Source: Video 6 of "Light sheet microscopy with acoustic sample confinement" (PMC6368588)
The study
The authors hold living embryos and larvae in fluid with ultrasound instead of agarose gel, image them by light sheet fluorescence microscopy, and use zebrafish larvae to study how the heartbeat responds to drugs.

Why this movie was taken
It is the strain video that goes with the contractility mapping of the zebrafish heart. The transgenic line (mbp:GFP) carries a cmlc2:GFP reporter expressed in the heart; larvae in the main drug experiments were 2 days post-fertilisation, in low-dose tricaine at 22 °C. Each image is probably a projection through depth, the mode used for heart-rate recording. Brightness appears to be the fluorescence. Colour (blue to red) shows volumetric strain rate, the relative change in volume between consecutive frames, calculated from 2D optical flow and smoothed (11 µm Gaussian). The text does not say which colour is expansion and which contraction, nor which chamber is atrium or ventricle in this view. Heartbeat sequences were recorded at 20 frames per second; playback timing and drug stage are not stated. Single panel, no clock or scale bar.

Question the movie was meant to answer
Where in the heart does local volume change, and how does this pattern vary over time?

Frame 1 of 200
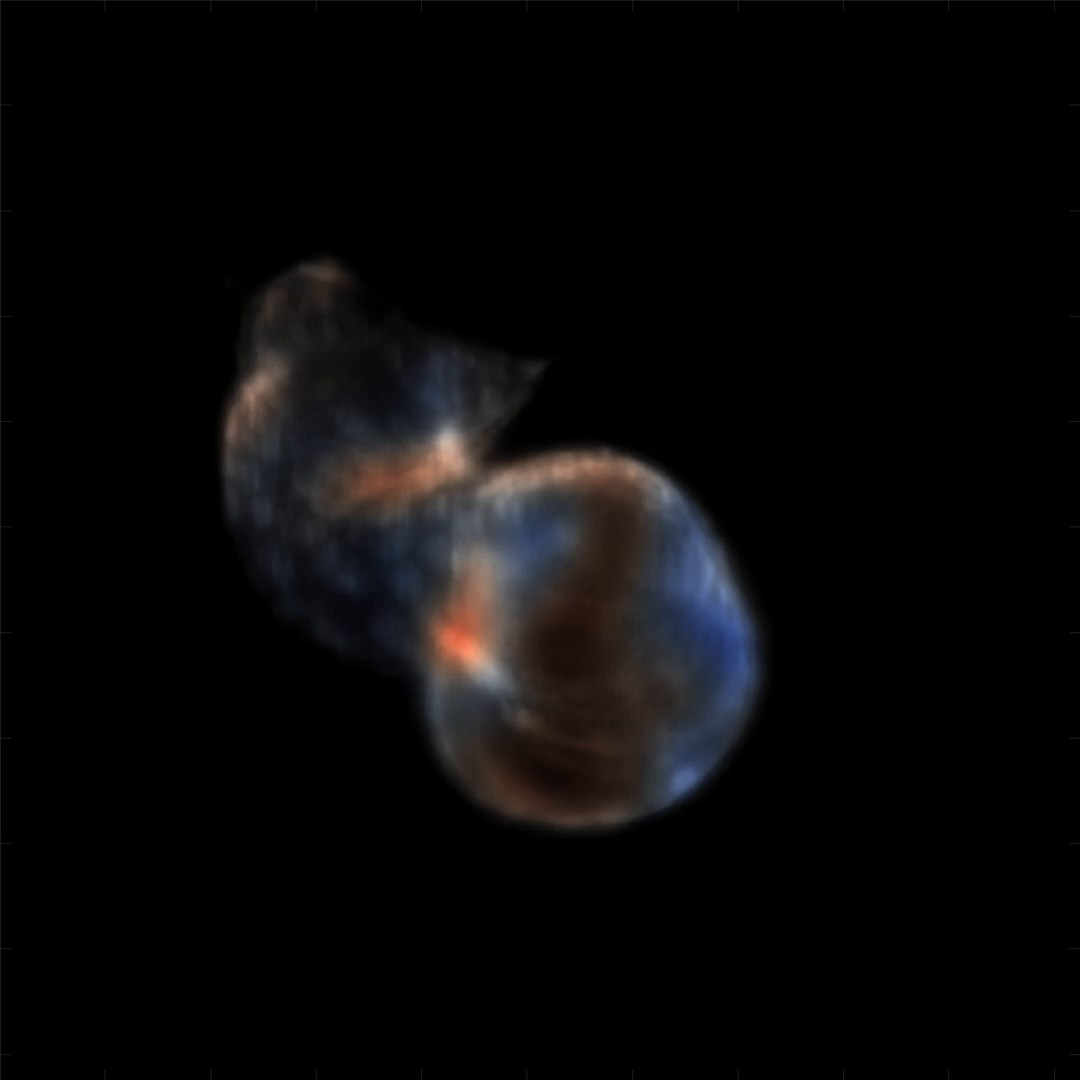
This is the two-chambered heart of a zebrafish larva, probably about 2 days old, with its muscle cells marked by cmlc2:GFP. The two lobes meet at a narrow waist, the atrioventricular canal. The rounder lobe, with its brighter, sharper rim, is probably the ventricle, and the dimmer, thinner-looking lobe probably the atrium, though the source does not identify them.

In zebrafish at this stage, pacemaker cells at the inflow end start each beat. Excitation crosses the atrium, slows at the canal (a delay present from 36 hours; PMC8558220), then spreads through the ventricle. Calcium release makes each muscle cell shorten, so the chambers empty in sequence and blood moves forward. The strain map asks where and when the wall deforms during that cycle.

At this instant the heart is not deforming uniformly. The presumed ventricle's middle and the patch beside the canal share one sign, while its far outer wall carries the opposite sign at least as strongly. The canal-side patch stands out mainly because GFP is bright there; the dim middle deforms about as fast. The presumed atrium also contains both signs, with a strong band leading to the canal. The presumed ventricle looks broad and rounded, so it may be well filled, but one frame cannot fix the phase, and the sign convention is unknown. Because strain comes from a 2D projection, wall sliding or twisting could contribute to local extremes.

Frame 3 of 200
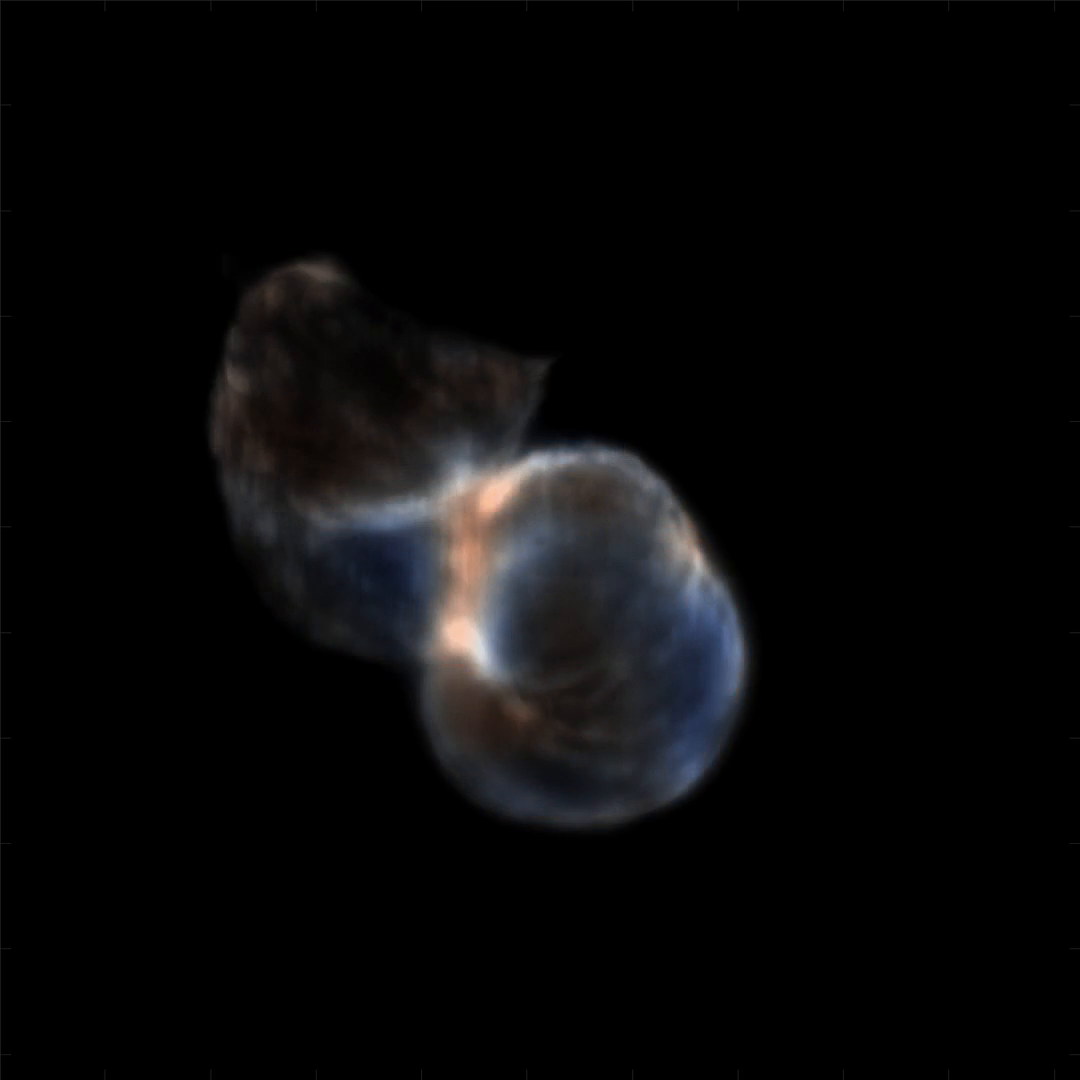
The heart is probably switching from atrial emptying to early ventricular contraction. The presumed ventricle's outer wall has moved slightly inward, while the outer wall of the presumed atrium bulges outward, as expected if the atrium relaxes and refills as the ventricle begins to shorten. In projected area the ventricle loses about 6% while the atrium gains about 8%, so whole-heart drift alone cannot explain the change. Frames 1 and 2 hold the same image, so the switch takes a single frame, or about 50 ms at 20 Hz.

The strain signs fit this reading: much of the upstream atrium has flipped sign, and the middle of the ventricle has lost much of the sign opposite to its outer wall. The sign held by that inward-moving wall may therefore mean contraction, though the atrial region beside the canal shares it and does not fit a uniformly filling chamber.

The canal muscle now forms a sharp, GFP-bright band between the chambers. It has probably bunched together or turned edge-on; narrowing here would limit backflow, but neither blood nor the valve-forming cushions are labelled.

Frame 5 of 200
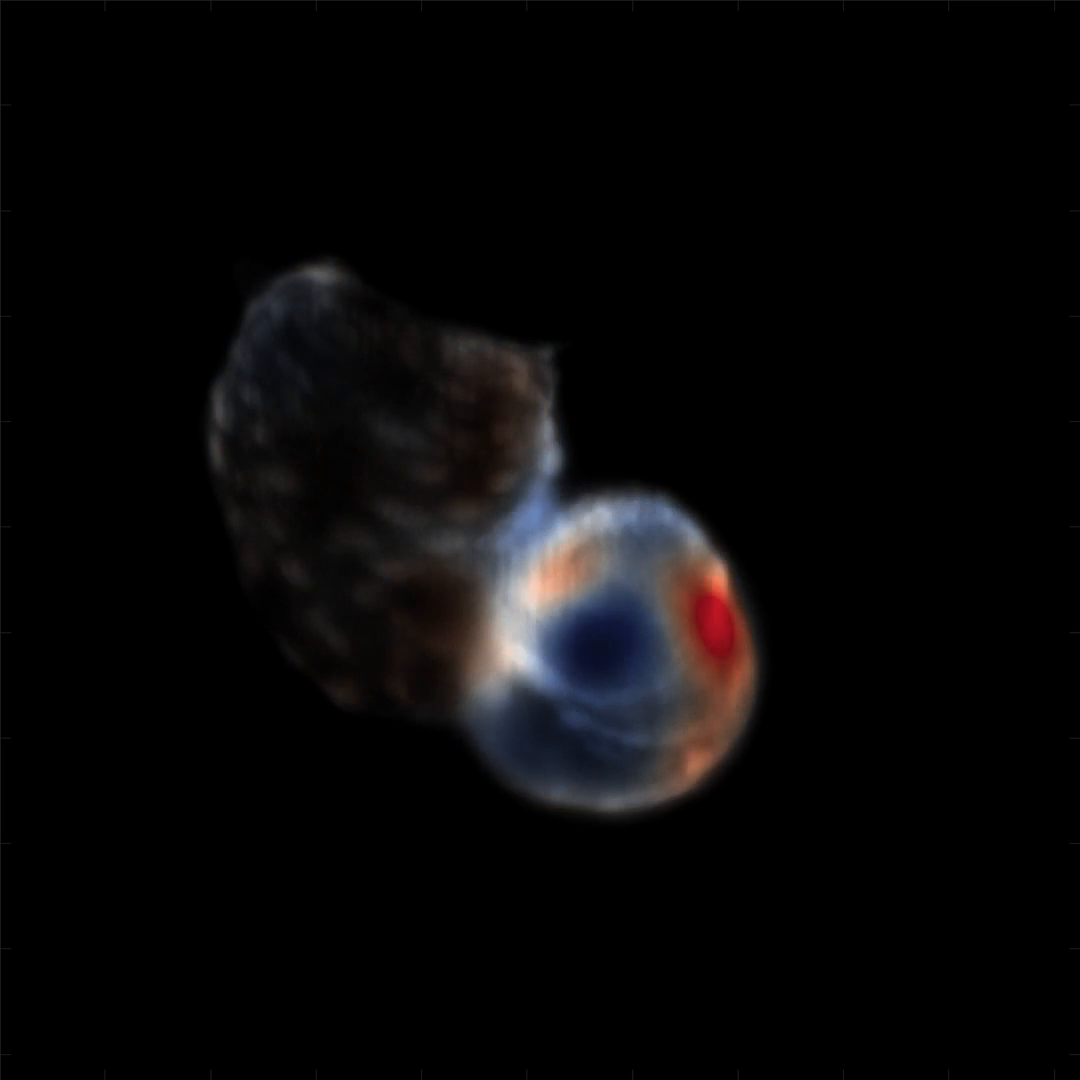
The presumed ventricle is now in systole, shrinking as the atrium relaxes and fills. The ventricle shortens mainly from its canal side: the canal and adjoining wall travel toward the far ventricular wall, which barely moves and even shifts slightly outward. This base-first displacement probably also helps draw the atrium open. The atrium enlarges into the vacated space, and the bright crease across it fades as its folded wall smooths out; the dimmer GFP fits muscle stretched thinner.

Much of the shrinking ventricle's interior now carries the sign I tentatively called contraction, which supports that reading. The atrial region beside the canal, which did not fit before, has flipped to the opposite sign as it fills.

The ventricle's far wall has also flipped, to an extreme as strong as the interior's but opposite in sign. It may be thickening as its fibres shorten or being pushed outward by pressure, though rotation in projection could contribute. The canal's GFP-bright band has broadened and merged with the adjoining ventricular wall as it travels, so muscle is probably gathering there, but it gives no clear sign of closure.

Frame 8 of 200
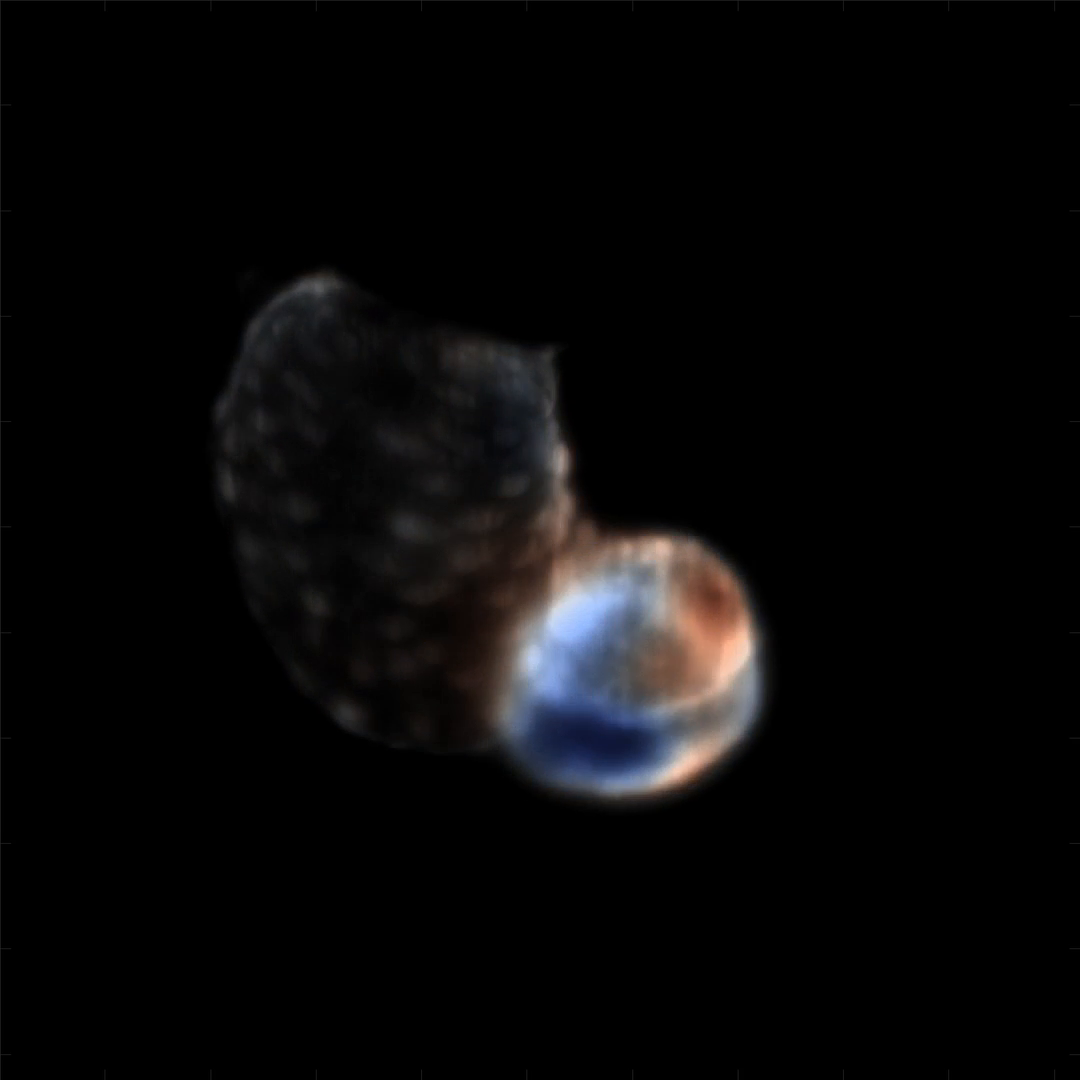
The presumed ventricle is approaching end-systole. Its canal-side walls keep drawing inward, but the shortening slows and the wall on the outer side of the canal has almost stopped by the end of the interval. Its muscle is now packed into a smaller, rounder chamber, which probably explains the brighter GFP in projection.

Before this slowing, the sign I linked to contraction spread over most of the ventricle, including that wall, which supports the assignment. It has since reversed across the wall and into the chamber's middle, while the opposite side stays strongly in the contraction sign. Some regions have therefore probably stopped shortening, or begun relaxing as calcium is cleared, before others. The chamber is not yet visibly enlarging, so redistribution or twisting of the wall remains possible.

The atrium still lengthens into the space the ventricle gives up. Its dim, stretched-looking wall carries mostly weak strain, except near the canal, suggesting that much of its filling is done.

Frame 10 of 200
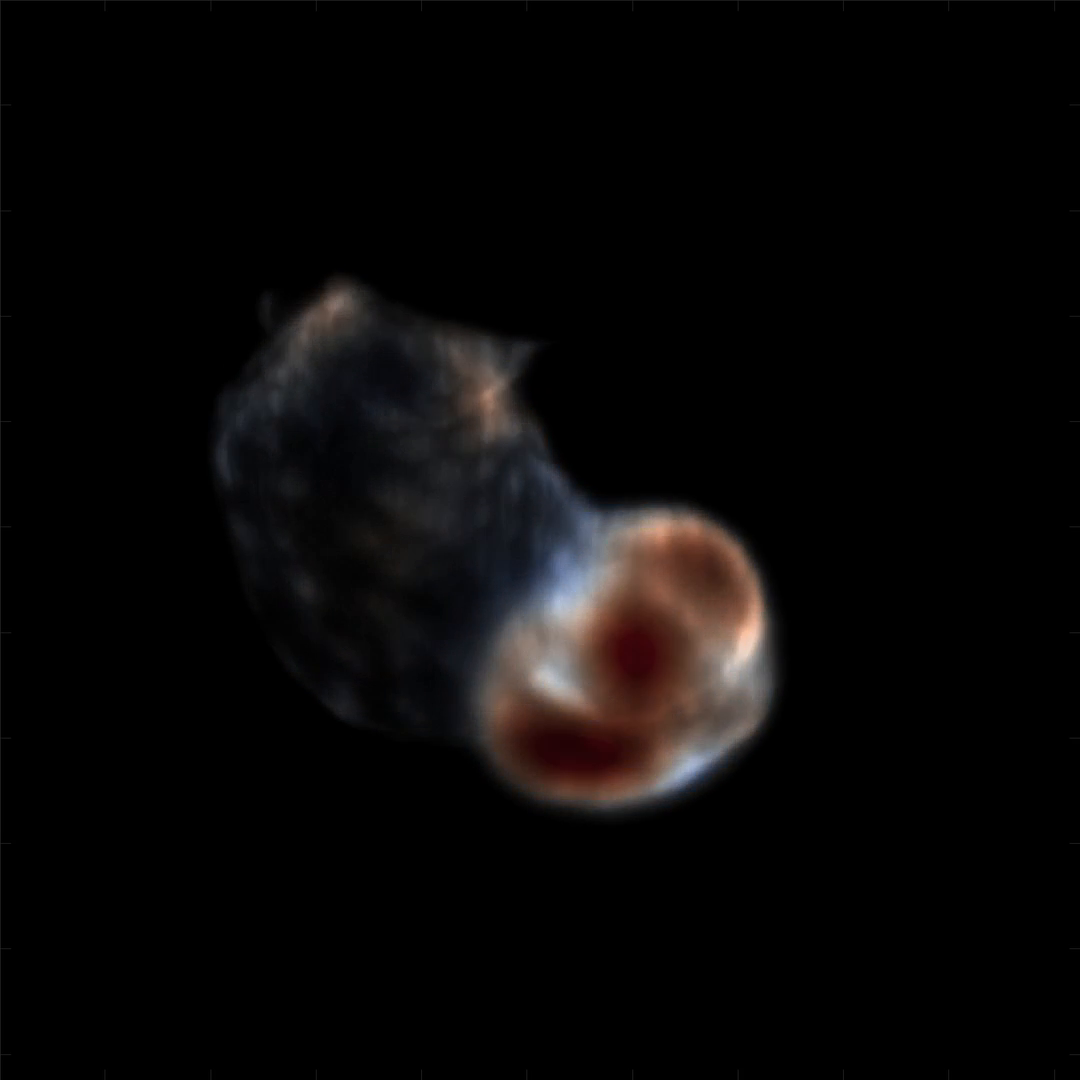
The presumed ventricle has passed from systole into filling, and the presumed atrium has begun its next contraction. Ventricular relaxation comes first: the chamber starts to widen and most of its wall switches to the expansion sign, while a patch beside the canal still carries the contraction sign. This supports the earlier suggestion that regions relax out of step, probably as calcium is cleared and crossbridges release.

The atrium follows. Its upstream and outer walls pull inward, and the contraction sign spreads over most of it, including the tissue leading to the canal. As the ventricle then enlarges further, its expansion strain intensifies in the middle and along the wall that was last to contract. Elastic recoil probably starts filling and atrial contraction then adds to it, though blood is unlabelled.

The atrium's bright upstream tip and outer shoulder carry the expansion sign despite moving inward, so folding or wall thickening may distort the projected strain there.

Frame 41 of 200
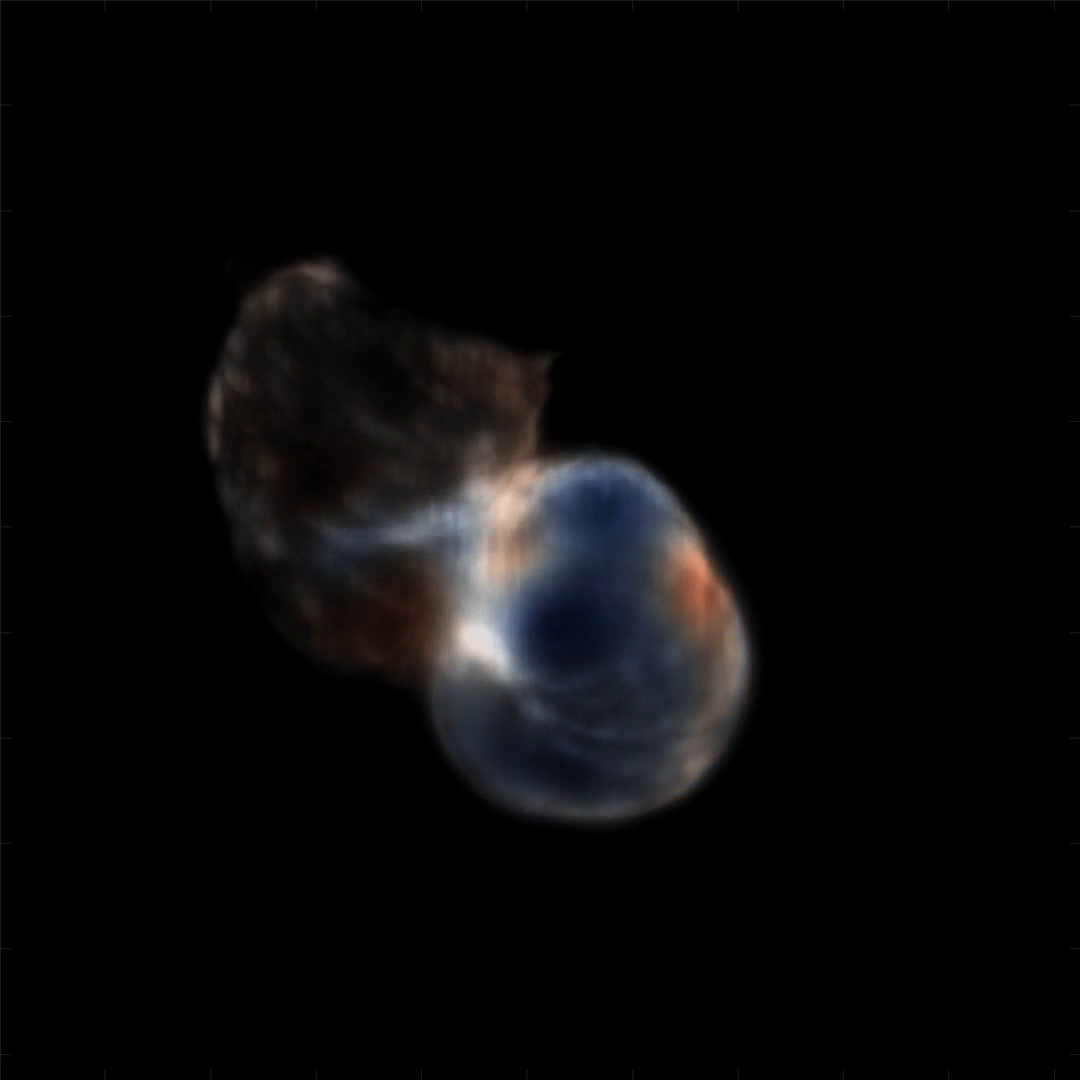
The heart has kept a steady, ordered rhythm over about three beats: each atrial contraction is followed by a ventricular one, with no dropped beat, chamber dilation or drift in pattern. It beats about every nine frames, or roughly 130 per minute if each frame is one 20 Hz recording frame. The presumed ventricle is now entering systole, still large but mostly in the contraction sign, while the re-expanding atrium still carries its crease. In both chambers the average strain sign follows the change in projected area, which makes the sign assignment firmer.

The repeats refine my account of filling. The ventricle switches to expansion strain and gains only about a tenth of its filling, measured as projected area, before the atrium starts to shrink; it then enlarges abruptly as the atrium empties. Atrial contraction therefore probably supplies most of the filling, with relaxation preparing the chamber. Adult zebrafish also fill mainly during atrial contraction (PMC5278526).

The ventricle's far wall opposes the interior for much of each beat, contracting in sign during late filling and expanding during most of systole. The two are not exact mirrors: in early filling, when the interior expands strongly, the far wall averages near zero, and as systole begins both carry the contraction sign before the far wall reverses. That weakens simple outward bulging under pressure; muscle probably thickens as it shortens and thins as it stretches, though rotation through the projection could produce a similar alternation.

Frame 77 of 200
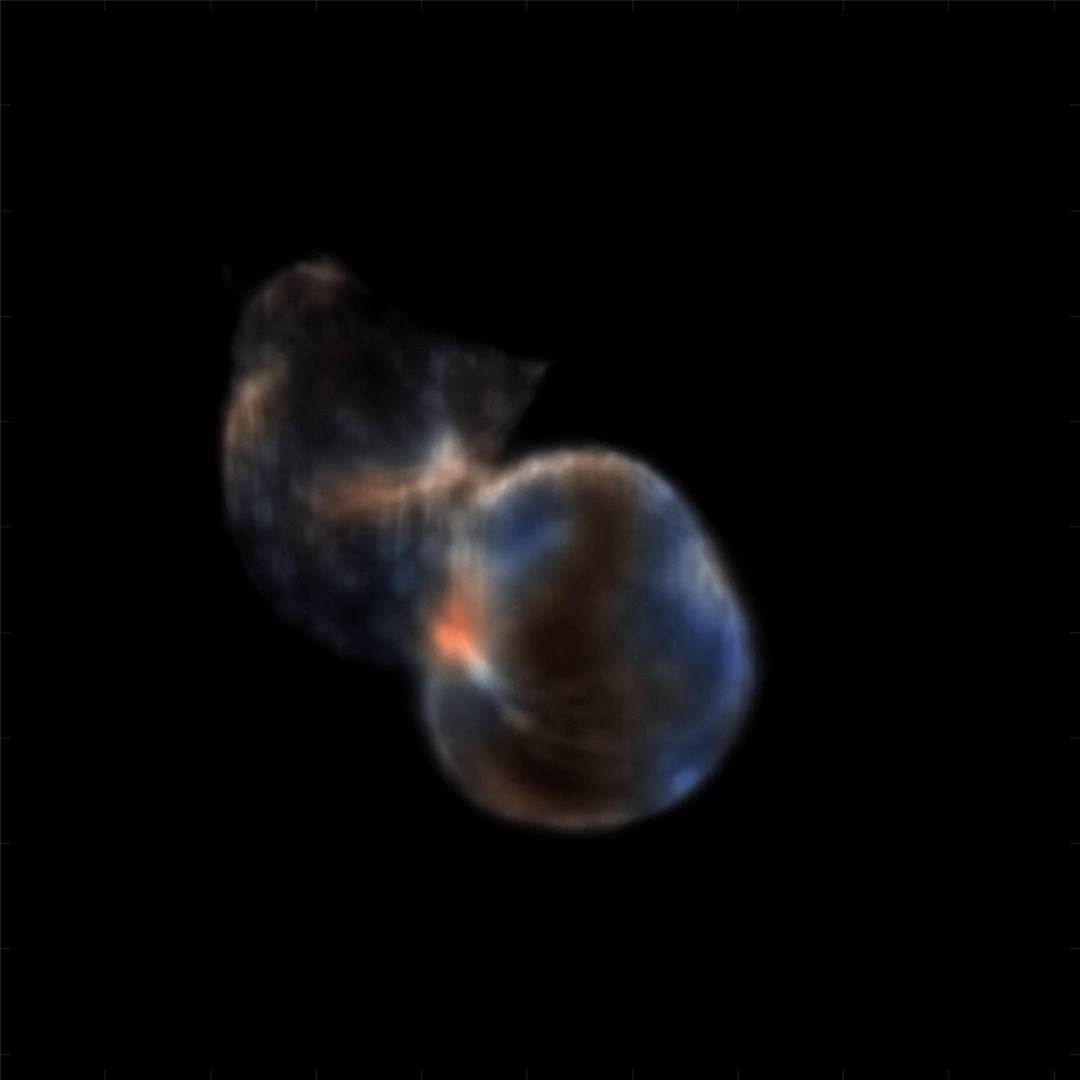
The heart has completed almost four more beats without visible change in rhythm, chamber size or sequence; fullest and emptiest projected areas vary by only about 2% from beat to beat. Pacing and conduction are therefore probably stable over this stretch, though only their mechanical result is seen. Three beats take about 28 frames, which refines the period to roughly 9.3 frames, or 129 per minute at 20 Hz. The atrium is now finishing its contraction and the ventricle is nearly full: its middle still carries the expansion sign, while its far wall and a patch near the canal carry the contraction sign.

Regional timing also repeats. In the latest beat the ventricular middle again switches to expansion while the canal-side wall still contracts, so late relaxation there is probably a regular property of this heart.

The atrial crease carries the expansion sign as that chamber empties and the contraction sign as it refills, opposite to the chamber around it. Folding and unfolding of muscle therefore probably contribute to these reversals, and could contribute at the ventricle's far wall too, so thickening need not explain them alone.

